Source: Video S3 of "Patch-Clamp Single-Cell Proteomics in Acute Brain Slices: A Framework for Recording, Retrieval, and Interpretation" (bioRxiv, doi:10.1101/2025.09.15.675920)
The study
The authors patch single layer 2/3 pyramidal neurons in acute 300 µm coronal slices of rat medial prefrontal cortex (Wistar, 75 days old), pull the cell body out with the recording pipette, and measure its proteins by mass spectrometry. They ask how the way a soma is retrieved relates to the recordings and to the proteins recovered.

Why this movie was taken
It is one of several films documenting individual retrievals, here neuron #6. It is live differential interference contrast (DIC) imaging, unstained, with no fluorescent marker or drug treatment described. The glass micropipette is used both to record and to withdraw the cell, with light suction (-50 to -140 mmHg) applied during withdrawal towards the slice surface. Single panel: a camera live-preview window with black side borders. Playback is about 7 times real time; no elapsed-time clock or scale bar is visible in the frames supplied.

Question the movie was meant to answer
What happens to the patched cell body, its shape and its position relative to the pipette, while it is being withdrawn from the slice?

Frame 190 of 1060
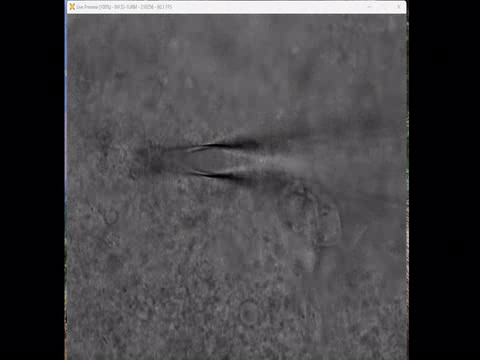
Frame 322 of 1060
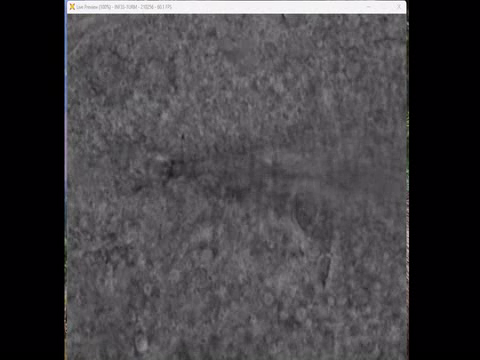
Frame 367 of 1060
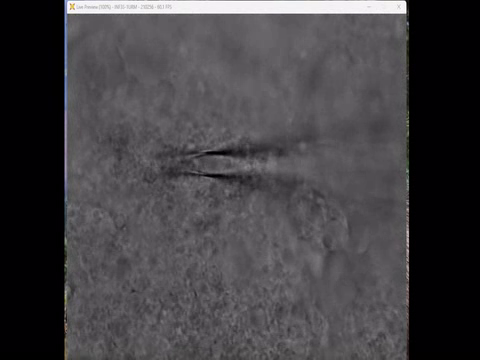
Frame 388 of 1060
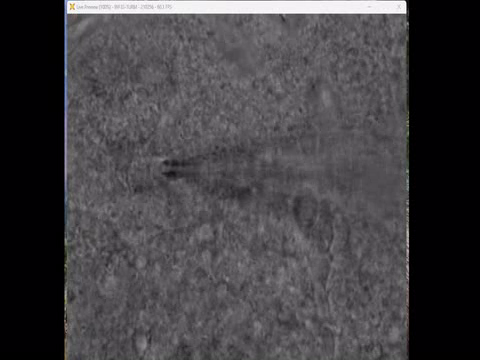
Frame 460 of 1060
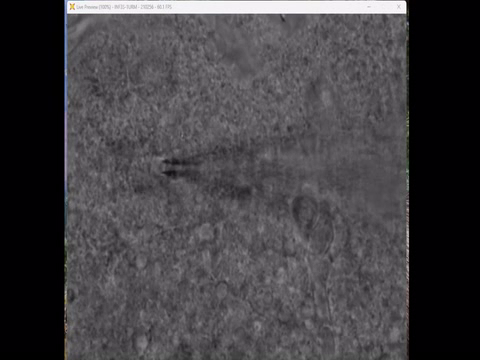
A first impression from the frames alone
The lifted body looks much smaller than neighbouring somata: most cytoplasm may have been lost during the first lift, leaving something like a nucleated patch. Seen: before the lift the mouth rests on a broad, pale body. After it (frames 302, 487-562, 875) the body under the mouth is compact, about twice the mouth width, and well below the width of the triangular pyramidal-looking soma and the swollen cell in the same slice. The notes treat it as an intact soma that loses volume only after about frame 873. Inference: there may have been two losses, an early one as the soma was pulled from its processes, when the membrane closed around the nucleus, and a late one at the mouth. That would make the recovered sample rich in nuclear protein and poor in cytoplasm. Against this, only single optical sections are seen, the original outline is incomplete, and the swollen cell is not a fair size standard.

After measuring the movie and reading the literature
A neuron's body shrinks while being pulled out
The cell body pulled from the slice becomes a small ball before its last loss at the pipette mouth, but similar small balls appear in two of the three other filmed retrievals, and the published recordings argue against it being only a membrane-wrapped nucleus.

First, what could not be tested: the nuclear-to-cytosolic protein ratio (tables not readable here) and the time of the relocated recording against these frames (Zenodo). The cause of the shrinkage, and its effect on the proteins, are therefore open.

When a neuron is pulled from a slice on a pipette, how much of its body comes along? The first reader thought neuron #6 lost most cytoplasm in the first lift and was carried as something like a nucleus wrapped in membrane.

The shrinkage is probably real. Fitted radius is about 22 px in place, 23-25 px in 5 of 6 frames at 165-219, and 14-15 px in 4 of 5 frames at 297-541. Outlines are faint, single frames are often near background, and the fit missed the swollen cell in this movie. Still, large outlines win in 7 of 8 early frames and small ones in 9 of 10 later frames. The stated timing is wrong: the body is still broad in three sweeps after the lift begins, and becomes compact only between frames 221 and 295, as the mouth shifts sideways. Some cited later frames look like caps.

The same before/after measurement was run on the other films. Neuron #4, which kept firing repeatedly, and neuron #1, which gave the most proteins, both compact: 2 of 3. Neuron #7 does not show it at the lift; its starting outline cannot be told from background. So compaction is seen in 3 of 4 films, and cannot alone explain why neuron #6 did worse.

The nucleated-patch reading fits poorly. Relocated neuron #6 has about 47 pF and 195 megaohm (Fig. 3C) and still fires one spike (Fig. 4A). Mouse nucleated patches have about 251 square micrometres of membrane, hence about 2-2.5 pF (arithmetic mine); Patch-seq extraction ideally ends above 1 gigaohm. Some twenty times more membrane was connected, presumably dendrites, provided the recording came after frame 295; I infer a long hold after frame 387. One point the other way: neuron #6 lacks ITPR1 and RYR2, found in #1, #4 and #7 (Fig. 7), which could fit lost cytoplasm, though a small proteome would also give this.

The best account is ordinary: the soma rounds up and loses size during the pull, perhaps partly into the pipette, and more is lost at the mouth. The authors already plot the halved capacitance, estimate 25-50% soma loss and call this film a partial aspiration. What remains new is the visual timing and the compaction in two better retrievals.

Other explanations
(1) Nucleated-patch-like body after most cytoplasm is lost: about 12%. For: radius about 0.6 of the start; #6 lacks both intracellular-store channels ITPR1 and RYR2, present in #1, #4, #7 (Fig. 7), though RYR2 is also absent in #8-#12. Against: capacitance, resistance, spike; same final size in #4 (repetitive spiking) and #1 (most proteins, Fig. 5A); synaptic-cytosol terms in #6 look like the others (supplementary CC heatmap), a weak proxy. Could still arise after the last recording.
(2) Part of the soma drawn into the pipette (the authors' partial aspiration) from the early step on: about 35%, compatible with the best explanation. For: suction; lumen near the tip looks greyer after frame 181 than before 113. Against: the lumen is also grey at frame 63, before the lift.
(3) Focus or section artefact: about 18%. For: weak outlines and fast sweeps. Against: no late sweep shows the large outline clearly (frame 301 alone fits r 23); S1 and S4 change the same way with clear outlines.
(4) A different object on the mouth: about 3%.

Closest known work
Nearest: the source preprint (DOI version opened; v2 PMC12458218 opened by word search): same cells, capacitance loss and partial aspiration reported. PMC8428855 (opened, passages; Patch-seq): slow retraction under suction stretches and breaks the membrane around the nucleus into a nucleated patch, ideally above 1 gigaohm; same manoeuvre, different end product. PMC5100995 (opened, passages; Eyal 2016): nucleated patches from L2/3 cells, mouse area 251 um2, patches below 200 megaohm excluded. What is left as new: only the visual timing (frames 221-295) and that compaction also appears in S1 and S4. Other papers seen only as search results.

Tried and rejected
Unseeded circle search locked onto 8-10 px and failed its control. Local-texture map shows the swollen cell but not the body's edge. Lumen shading as a measure of aspirated content: confounded by focus. Swollen cell as size standard: unfair. Claim that compaction is common to all retrievals: narrowed to 3 of 4 after S2 did not show it. Literature searches found nothing closer.

